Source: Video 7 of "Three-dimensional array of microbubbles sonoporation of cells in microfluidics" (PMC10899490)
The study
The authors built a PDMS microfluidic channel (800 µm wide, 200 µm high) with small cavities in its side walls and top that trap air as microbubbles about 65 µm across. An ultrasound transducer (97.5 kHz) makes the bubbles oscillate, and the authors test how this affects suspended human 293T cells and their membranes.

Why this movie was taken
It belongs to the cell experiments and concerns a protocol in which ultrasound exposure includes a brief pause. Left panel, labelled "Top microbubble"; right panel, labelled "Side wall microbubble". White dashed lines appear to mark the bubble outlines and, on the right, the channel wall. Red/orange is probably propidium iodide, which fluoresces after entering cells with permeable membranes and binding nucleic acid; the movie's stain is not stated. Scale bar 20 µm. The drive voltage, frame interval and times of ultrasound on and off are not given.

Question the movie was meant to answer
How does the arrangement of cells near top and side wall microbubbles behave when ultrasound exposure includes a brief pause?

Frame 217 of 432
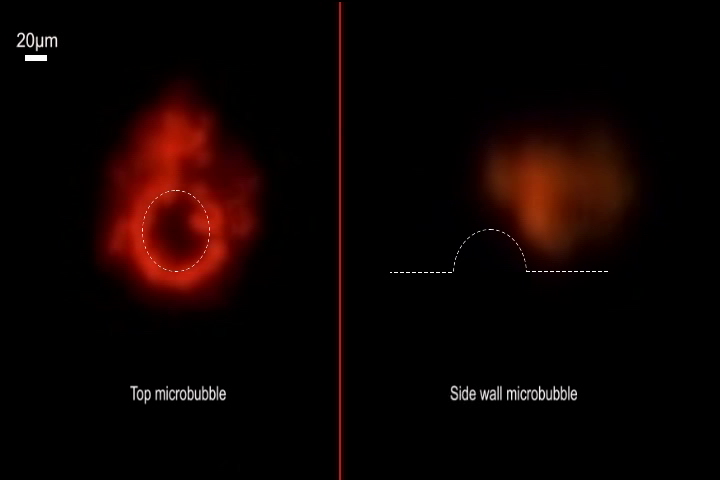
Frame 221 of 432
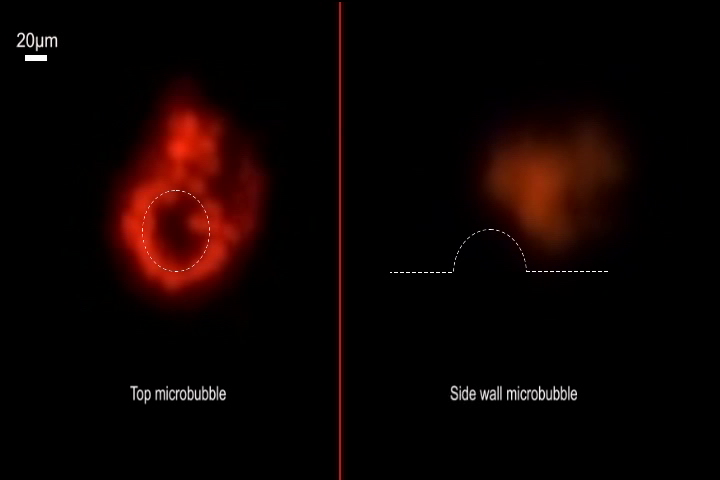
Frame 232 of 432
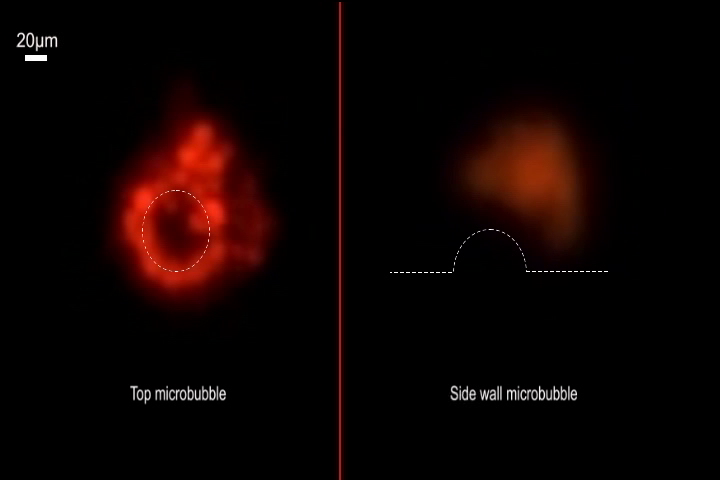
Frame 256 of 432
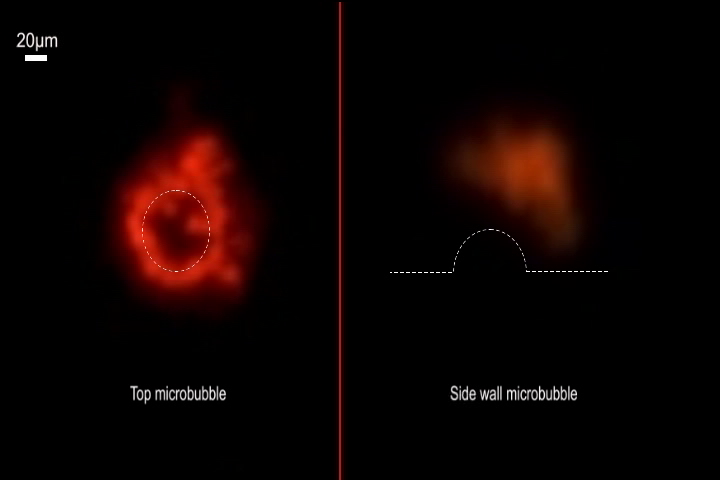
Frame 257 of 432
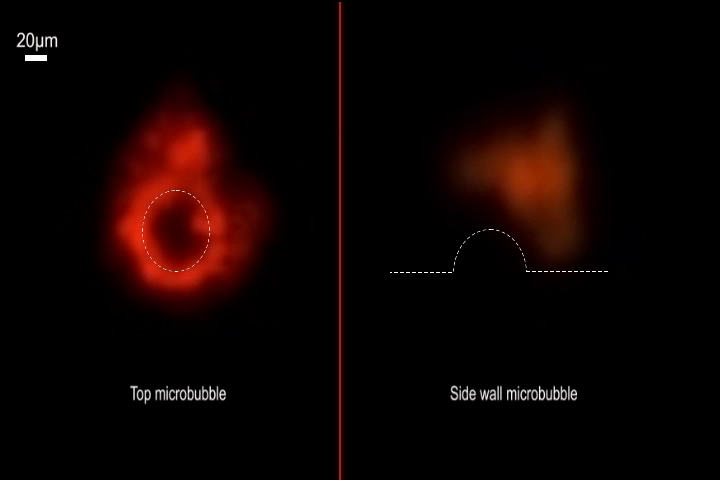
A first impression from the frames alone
Three reversible state switches shared by both bubbles, although the caption describes a brief pause. Frames: at about 221, 286 and 340 the top bubble's hazy outer cells become individually resolved as the side wall clump lifts off the wall. At 257, 308 and about 361-365 both changes reverse. The first onset appears to come in two parts (217, then 221), while the next two look like single steps. Inference: one command reaches both bubbles, so the panels probably share one recording. Three switches do not match one brief pause. A repeated duty cycle, manual amplitude changes or an unstable transducer resonance could produce them. Outer cells keep moving in the second and third intervals, so the drive may have dropped rather than stopped.

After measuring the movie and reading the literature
Cell clumps jump together but rarely rearrange lastingly
Three times the cells around two trapped bubbles change at the same moment and then switch back, as repeated ultrasound pauses would cause, but the layout changed beyond ordinary drift in only 2 of 6 cases.

First, what cannot be tested: there is no drive log, no time stamp and no way to follow single cells, so cause and remixing stay inferred.

Cells at the top bubble and the clump at the side wall bubble change together in 3 of 3 intervals (about 221-256, 286-307, 340-360). Outer top cells sharpen and the side clump sits 8-9 pixels higher, then both switch back. After frame 253, 6 of 7 large side jumps fall on the six strongest top changes among 53 view changes. That starting frame was chosen after seeing the data. Over the whole movie the match is 7 of 18, because seven early side jumps (49-81) have no top partner, although zero shift remains the best of 124. The top tuft also sharpens alone near 387-391. The first interval is gradual and leaves the side clump with a new shape. The observation is therefore only partly confirmed: pairing is real for these intervals, but "reversible" and "shared" are not general.

A shared change in ultrasound drive is the best explanation. Deliberate pauses fit the text; an unstable drive cannot be excluded. A stop and a reduction cannot be separated, since some cells keep moving but the paper notes that fluid does not stop at once.

The mismatch with the caption is largely answered by the paper. The caption says a brief pause, while Results says short pauses at intervals were necessary. None of the figures opened shows the pauses. AESOP had already turned its transducer off every 30 s to redistribute cells. Movie S6 shows no evident paired switching, but the timing statistic was not run there.

What is left is a count. Comparing layouts before and after each interval with equal gaps lacking an interval, only 2 of 6 changed more than every control: the side clump after the first and the top tuft after the third. The top ring gave 0 of 3. This corrects my earlier claim that the top rearranges while the side does not. The side clump after the second and third intervals was as similar as in undisturbed gaps (0.98 and 0.95), and the measure is sensitive: a 5 degree turn would lower it to 0.88.

So in this one recording most intervals moved the outline and put it back. Whether cells swapped places inside an unchanged outline is untested; cells in two colours with a logged drive would answer that.

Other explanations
1. Unstable drive or resonance switching between two levels: about 12%. Also predicts simultaneous switching; not separable without a log. The described pauses favour deliberate control.
2. Flow or pressure pulses: about 5%. The early side-only jumps show that non-shared forces can move the clump. Against: the clump returns to one height after intervals 2 and 3.
3. Refocusing or stage movement: about 2%. Ring and fixed spot stay in place in overlays, but ring contrast does rise in the intervals, which goes against dismissing focus entirely.
4. Splices or duplicated frames: about 1%. Duplicates exist, but in-between views appear at 257 and 361.
5. Independent recordings matching by chance: below 1% on the late timing test. Shared update frames (96 of 98) do not prove one recording, since an editor could impose them.

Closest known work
PMC8728830 (AESOP, opened): nearest. The transducer was turned OFF every 30 s to redistribute cells into different orbits and even out shear. Same: repeated pauses and their purpose. Differs: cells orbiting in vortices, not clumps held at bubbles; no before/after layout comparison in the passages read.
PMC6724477 (Meng 2019, opened): side wall bubbles; 98.46% of trapped cells released at shut-off. Differs: single cells, one shut-off; here the clump stays beside the bubble.
PMC4814581 (Ahmed 2016, opened): rotation turns on and off instantly and scales with voltage squared. Differs: single cells and worms.
PMC8295982 (opened): no matching switching in passages read.
Left as new: only the count of lasting layout changes per interval, 2 of 6.

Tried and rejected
Withdrawn from my first report: that the top tuft changes its layout at pauses while the side clump does not. The equal-gap test came out against it: the tuft returned after intervals 1 and 2 (0.97, 0.92) and changed only after 3 (0.78).
Also rejected: clump bottom edge (insensitive); whole-panel contrast (dominated by overlays); shared update frames as proof of one recording; equal mixing fractions at 257 and 361 (0.81/0.70 and 0.51/0.60, only suggestive); rigid registration of the clump (residuals often above 0.5); motion blur as proven.

